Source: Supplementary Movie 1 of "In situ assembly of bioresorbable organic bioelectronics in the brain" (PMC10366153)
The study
The authors inject a dark blue conductive polymer, A5, mixed with a monomer, ETE-S, into the brains of adult zebrafish through a 30 µm capillary, polymerise the monomer in place with a low voltage, and test the resulting soft electrode (A5–ETE-S).

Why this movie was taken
It tests the electrode in living tissue. One day after injection the brain was removed and cut into 300–400 µm sagittal slices. The fish are casper Tg(elav3:GCaMP6f); neurons carry a calcium sensor (green, brighter when calcium rises). A 10 µm tungsten microelectrode touches the polymer and delivers square voltage pulse trains for 5 s at a time, at 11 V, 9 V and 9 V; a lightning symbol marks each stimulation. Single panel, 4x objective, 1 frame per second, shown at 10x speed; no clock is visible in the two frames seen. Scale bar 500 µm. The two frames seen carry no labels for polymer, probe or brain regions. The file was identified by its caption and file order; Movie 3 is said to show the same regions without stimulation.

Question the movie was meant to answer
Does green fluorescence in the slice change around the times of stimulation, and if so where, when and for how long?

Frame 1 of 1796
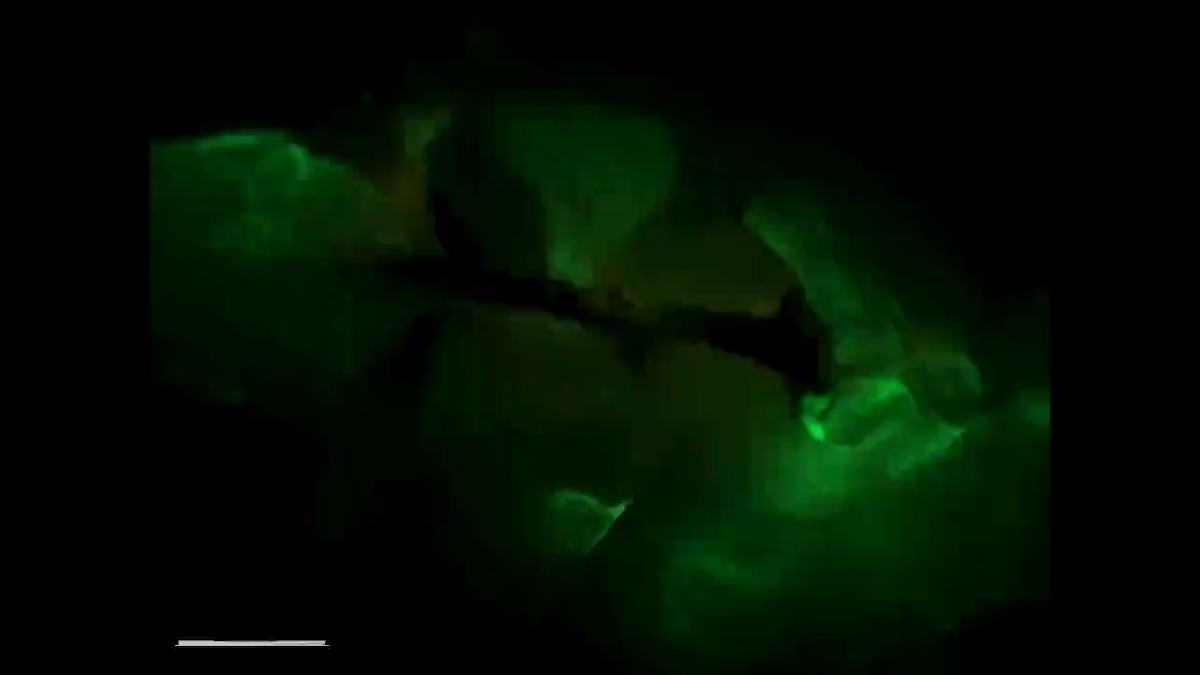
This is a living sagittal slice of adult zebrafish brain whose neurons carry GCaMP6f, a calmodulin-based sensor that brightens on binding calcium. Neurons normally keep cytosolic calcium near 100 nM by pumping it out. Depolarisation opens voltage-gated calcium channels, and a burst of spikes raises the signal within a fraction of a second, to fade over about a second or more once firing stops. At one frame per second, the movie can follow summed population responses but not single spikes.

The experiment asks whether pulses delivered through the polymer depolarise neurons, and whether excitation stays near the electrode or travels along axons and synapses.

No stimulation symbol is present, so the tissue appears to be at baseline. GCaMP signal is uneven: several neuron-rich territories glow diffusely, a few compact patches and margins are brighter, and the central tissue is dim. One frame cannot separate higher resting calcium from denser sensor expression, thicker tissue or calcium-loaded neurons injured by cutting. The non-fluorescent band through the middle, more than a millimetre long, is probably the light-absorbing polymer, perhaps with the probe, though a ventricle or tear could also look dark. The brightest patch borders one end of it, but that proximity alone is not evidence of a response.

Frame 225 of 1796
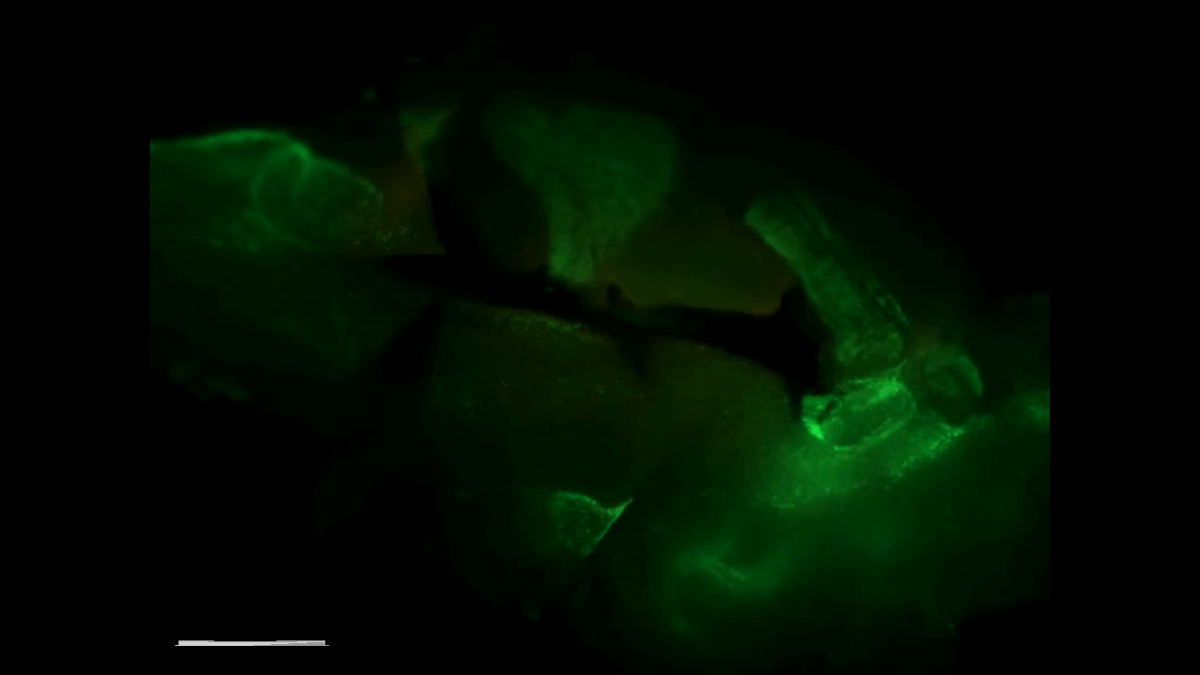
The slice's neurons hold a steady baseline through this interval: the GCaMP pattern shows no regional rise or spreading wave, and no stimulation symbol is present. The finer detail since the start is recovery from poor video compression, not neurons switching on. Brief responses between the sampled moments could have been missed.

This persistence narrows the meaning of the bright regions. Calcium from a single burst should clear within seconds, so the lasting glow probably reflects dense sensor-expressing cell bodies or neuropil, ongoing activity, or cut neurons that can no longer pump calcium out. Fine bright puncta, probably individual neurons or small clusters, stay lit in the brightest territory and along the tissue edge below the dark band.

That band now follows sharply bounded tissue edges and opens into side clefts, so I would weaken the earlier polymer reading: a ventricle or gap between brain parts is at least as likely. The electrode's position remains unresolved.

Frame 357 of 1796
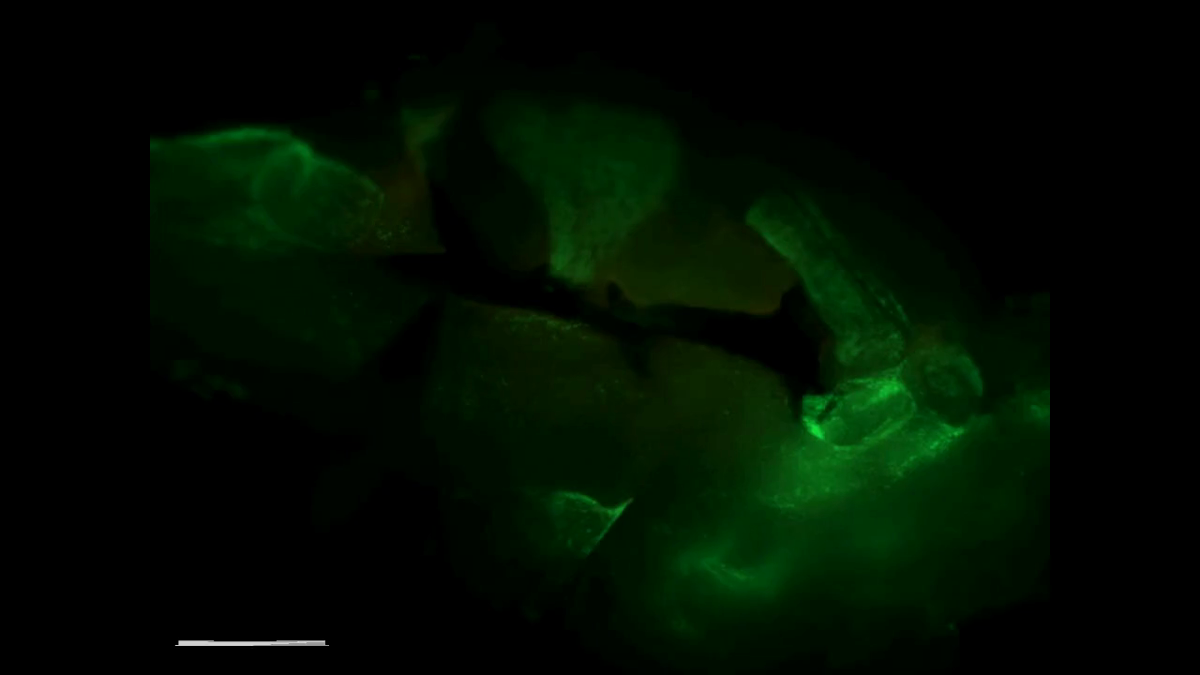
The neurons remain at baseline: no region's GCaMP signal rises and holds above the small flicker between sampled moments, and no stimulation symbol is present. The puncta near the cut margin of the lobe at the far end of the slice vary slightly in clarity but stay in place, so I would not call them firing cells. Brief transients between samples could still be missed.

The quiet also says something about the slice. In injured or oxygen-starved brain tissue, neurons can depolarise together and pass on a calcium wave at a few millimetres per minute, partly through released potassium and glutamate. No such front crosses this tissue, and the bright cut edges do not visibly expand, which argues against widespread calcium overload here, though not against local damage. It does not prove the neurons are excitable; that needs a response. A rise locked to a later pulse train would stand out against this baseline.

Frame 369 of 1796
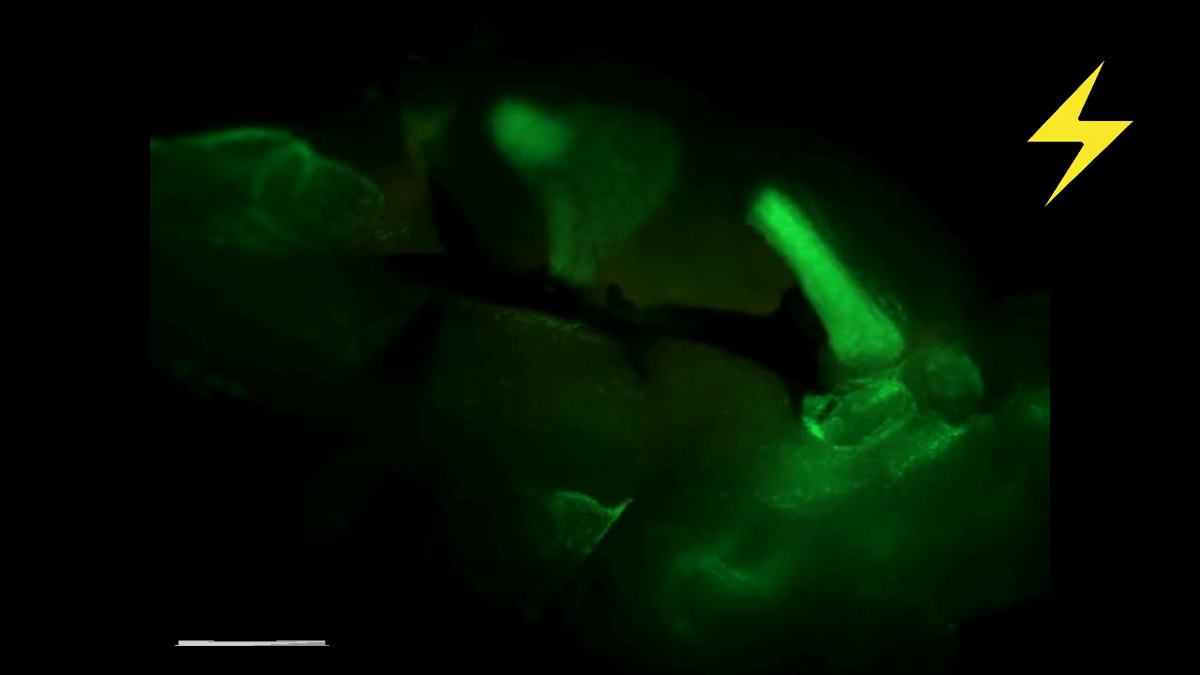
Neurons in two main territories now load with calcium as the stimulation symbol appears, the first evidence that this slice is excitable. A spot at the corner of the fan-shaped territory and the base of the elongated band begin to rise in the same image as the symbol. The corner then widens into its neighbours. The lower half of the band, some 300 µm, lights almost as one within about a second, and a front then advances to near the tip, filling some 600 µm. Depolarisation opening voltage-gated calcium channels is the likely source.

If three file frames make one second, the front moves at about 120 µm/s, far too slow for a spike travelling along an axon. It suggests stepwise recruitment through synapses, or released potassium and glutamate. The band's sharp outline suggests one cell layer, perhaps cerebellar granule cells; the fan could be the valvula, the cerebellar lobe that reaches under the optic tectum in these fish (PMC8443705).

Weaker rises show that excitation reached further: the small round lobe beside the band's base, a small patch next to the fan's leading corner, and a diffuse area below the dark cleft all brighten. The brightest baseline patch does not respond. Whether the polymer triggered this needs repeats.

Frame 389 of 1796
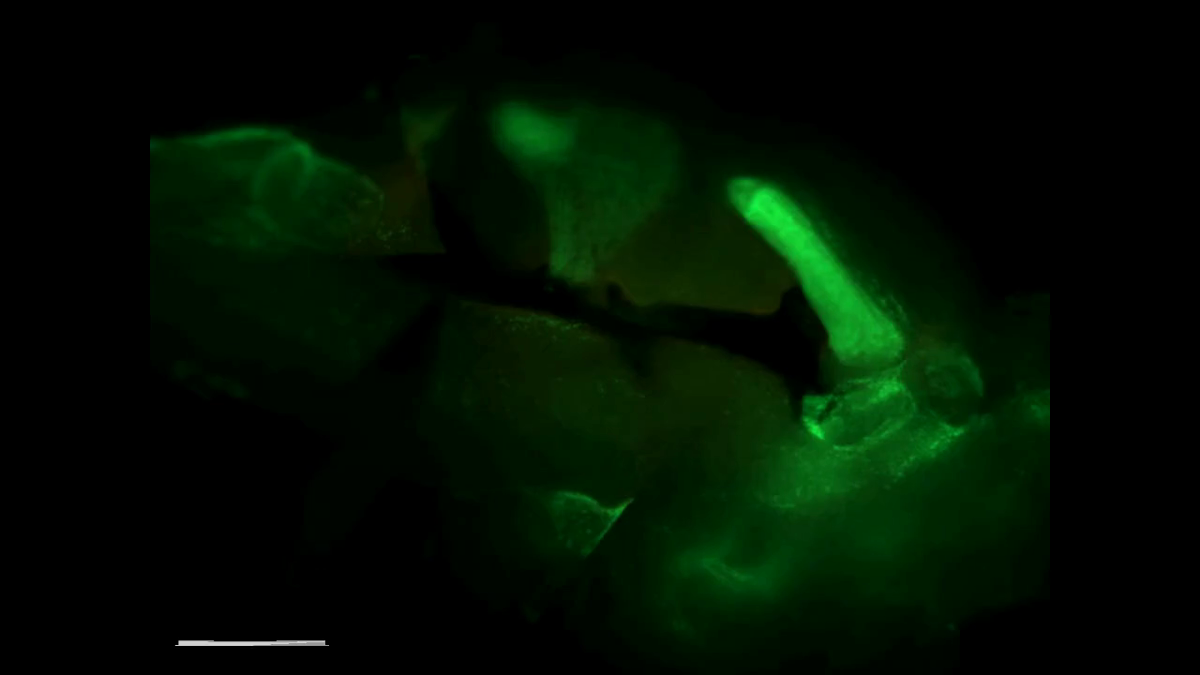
Neurons of the long band stay calcium-loaded, and the front finishes its course: it fills the curved tip within the first quarter of the interval, then stops where this excitable layer appears to end. The base, among the first parts to light, has dimmed only slightly, and the band still glows when the stimulation symbol disappears.

The other responding sites behave differently. Neurons in the corner of the fan-shaped territory are already losing signal before the symbol goes, as pumps and exchangers presumably export calcium. The small round lobe beside the band's base, and the small patch next to the fan's corner, fade sooner still. The diffuse area below the dark cleft does not fade at all: its modest rise becomes a plateau. Its cells may be held depolarised or slow to clear calcium.

GCaMP6f itself unbinds calcium fast enough to follow the declines, so the band's plateau suggests continued firing or held depolarisation. Spreading depolarisation or sustained discharge could do this, but so could steady drive from the pulses, since the symbol, shown for roughly nine seconds if three frames make one second, is still present for most of the interval. How soon the band recovers will help separate them.

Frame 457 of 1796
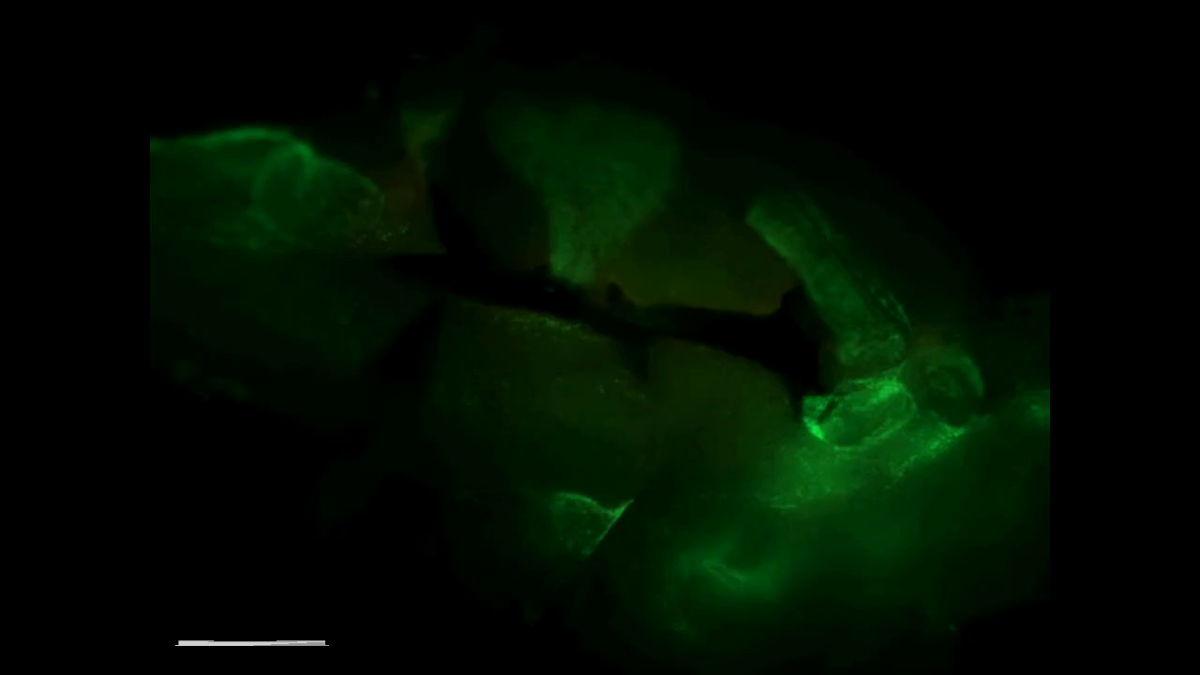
The band's neurons now recover. Their calcium signal stays high for some seconds after the symbol has gone, then falls first in the lower middle, about a second later at the base, and last toward the tip; most of the drop is over by mid-interval. The fan-shaped territory's corner has cleared before that, and neither site flares again.

The base and lower middle lit almost together and the tip last, so this order suggests each stretch stays active for a roughly fixed time, about 13–15 seconds if three file frames make one second. Outlasting the pulses points to self-sustained activity, such as an afterdischarge or a short spreading depolarisation, rather than direct drive throughout. Firing or depolarisation presumably ends locally as potassium and glutamate are taken up, and pumps and exchangers then export calcium.

The band's return to a dim, steady level argues against calcium overload there. The diffuse area below the dark cleft is the exception: it stays about half again as bright as before the pulses, so its cells may still hold raised calcium. A repeat response would show whether excitability has returned.

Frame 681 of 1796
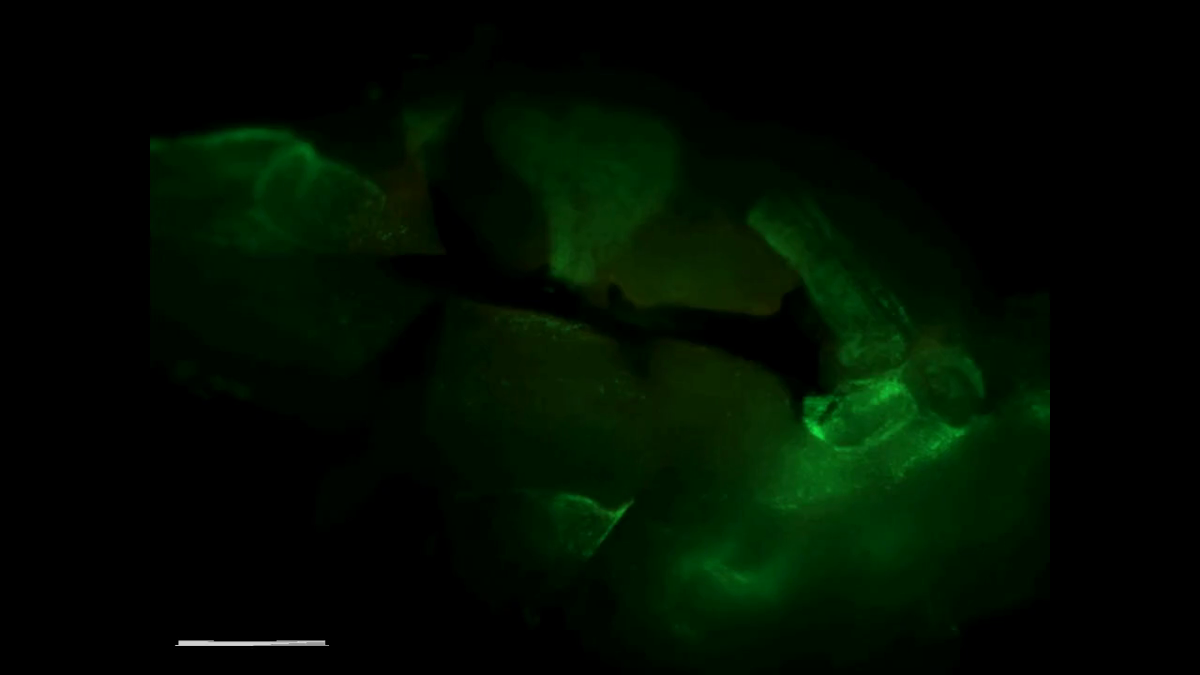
Most of the slice's neurons rest: the long band, the small round lobe and nearly all of the fan-shaped territory hold low GCaMP signals, and no stimulation symbol is present. One small group does not. Near the end of the interval a spot about 70 µm across in the fan's upper body brightens slightly for some four or five seconds and fades where it began. No pulse is being given, so these cells probably fired on their own, too few or too weakly to recruit their neighbours.

No wave like the band's first response occurs, which supports stimulation as the trigger of that wave, though one trial does not prove it. The tissue has not been tipped into repeated seizure-like discharges or cycling depolarisations.

The diffuse area below the dark cleft, which brightened at the first train, is still fading slowly. Calcium there clears over minutes rather than seconds, perhaps in injured or deep cells.

Resting calcium alone cannot show that excitability is back: neurons can stay refractory for minutes after spreading depolarisation in other brain tissue. The next pulse train tests that.

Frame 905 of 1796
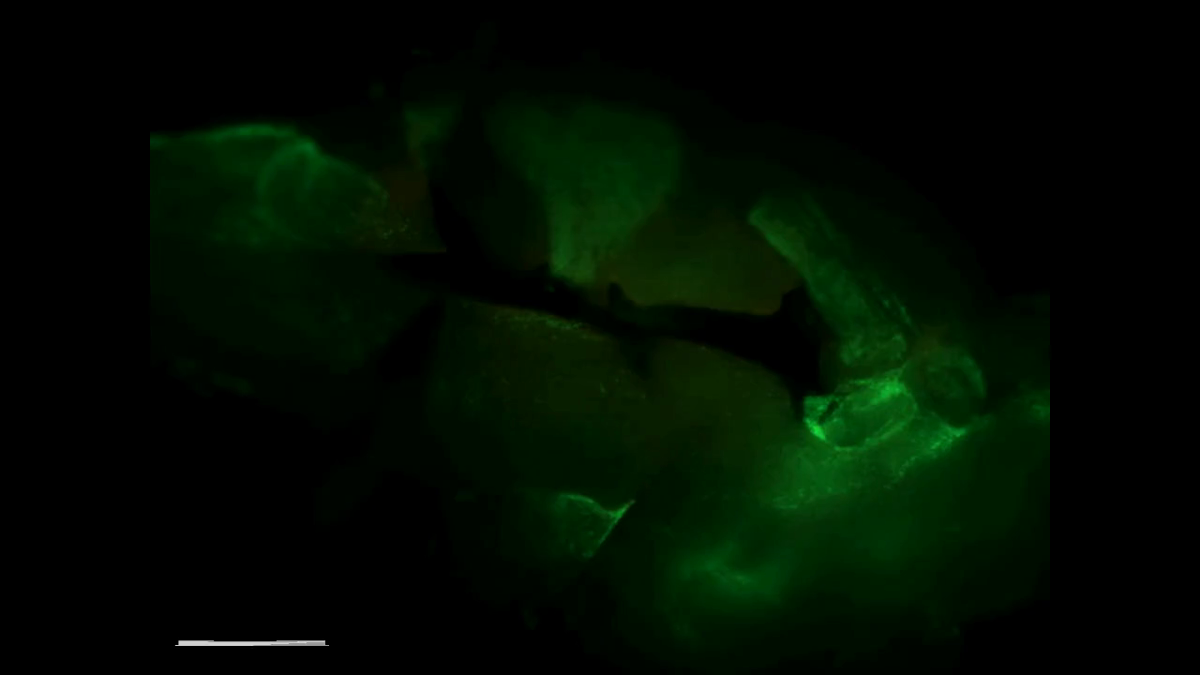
The slice's neurons stay close to rest: no large GCaMP wave occurs and no stimulation symbol is present. The long band, the fan-shaped territory and the small round lobe all hold low signals. At most, a very faint flicker lasting several seconds appears near the fan's leading corner, perhaps a few cells firing without pulses.

The longer quiet strengthens the link between the earlier wave and the pulses, but adds no new test of it. The brightest patch and the cut forebrain end dim gradually, by a few per cent, without spreading or flickering. Slow photobleaching or a small focus drift would do this, so the decline need not mean that cells are dying. Neurons whose membranes had just ruptured would probably lose their sensor faster, so most of this glow more likely comes from intact, densely expressing cells, or from injured cells holding stable high calcium. Whether the band's neurons can be recruited again remains open.

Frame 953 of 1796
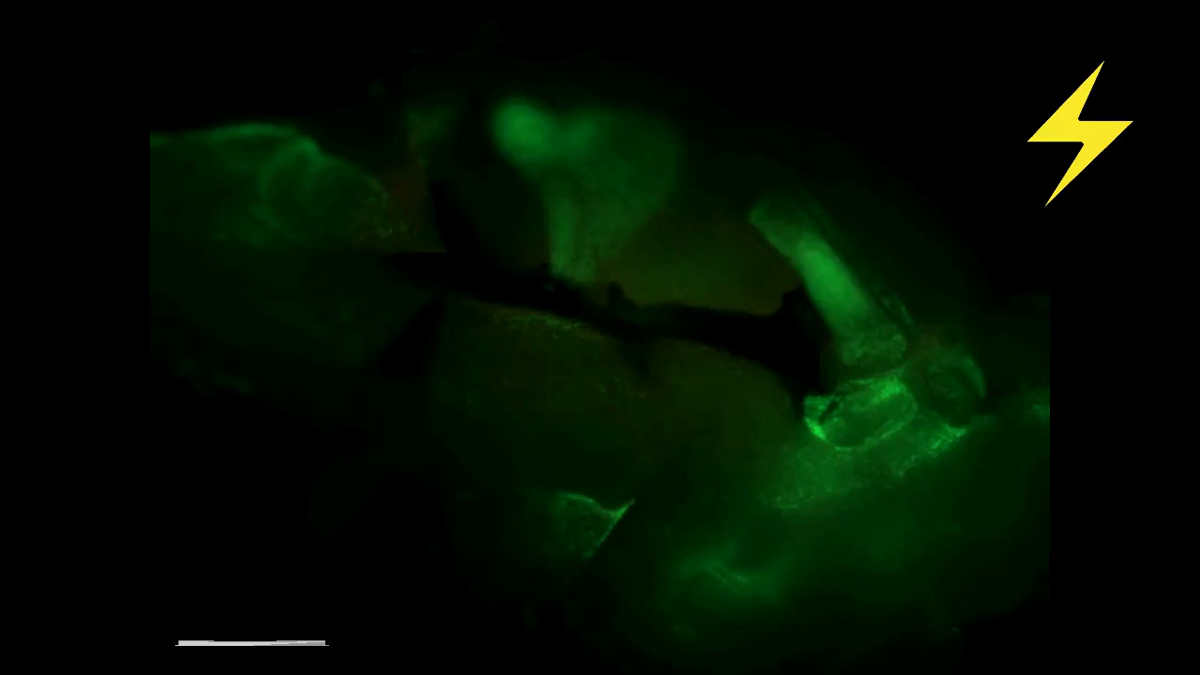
The slice's neurons are excitable again: as the second stimulation symbol appears, the same two territories load with calcium. This confirms that the first response left no lasting block and, after minutes without a large wave, makes the pulses a much stronger candidate for the trigger. The fan-shaped territory's corner and the band's middle start within about a second of each other, at or just before the image that first shows the symbol. The corner then intensifies and a second patch appears beside it, while the band brightens only faintly at first and then strongly.

The band's activation is partial so far. Neurons along roughly 300 µm of its middle are lit, while the curved tip and rounded base stay near rest. That could be an advancing front caught midway, or a smaller recruited pool if this is the weaker 9 V train. The band starts differently from the first time, from its middle rather than with its base, so the most easily recruited cells may lie in the middle and the stronger first train may have reached the base directly.

The small round lobe and the patch beside the fan's corner, which both flared at the first train, barely rise now, so fewer sites respond. How far the band fills comes next.

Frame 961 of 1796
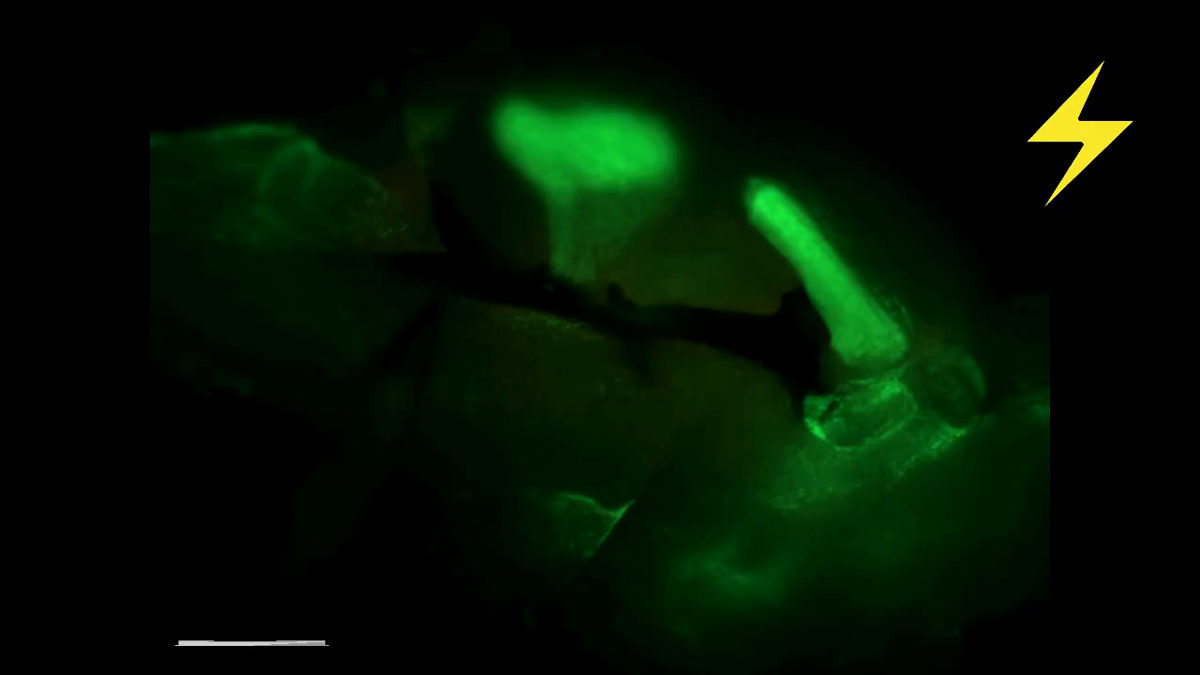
The band's neurons now fire or depolarise as one continuous population, so the partial filling seen earlier was a front caught midway, not a smaller recruited pool. From the middle, calcium rises in the base within about a second, and moves toward the tip at about 120 µm/s if three file frames make one second, before nearly filling it. That is about 7 mm per minute, within the 2–9 mm per minute reported for spreading depolarisation in cortex (PMC5602748), where released potassium and glutamate recruit neighbours. The run into the base is faster than that.

The fan-shaped territory responds far more than the first time: activity crosses its upper part from the corner, some 500–600 µm, in two or three seconds, while its stem and lower part stay near rest. A 200 µm stretch lights almost together. That crossing is too quick for typical spreading depolarisation and better fits a network discharge; seizure-like fronts in other brain slices travel at up to about 1 mm/s (PMC8797236). If this is the 9 V train, more cells responded to a weaker pulse, so local excitability, perhaps raised by the earlier episode, may matter more than voltage. The tissue between the territories stays dim, and the first-lit cells have not cleared while the symbol remains.

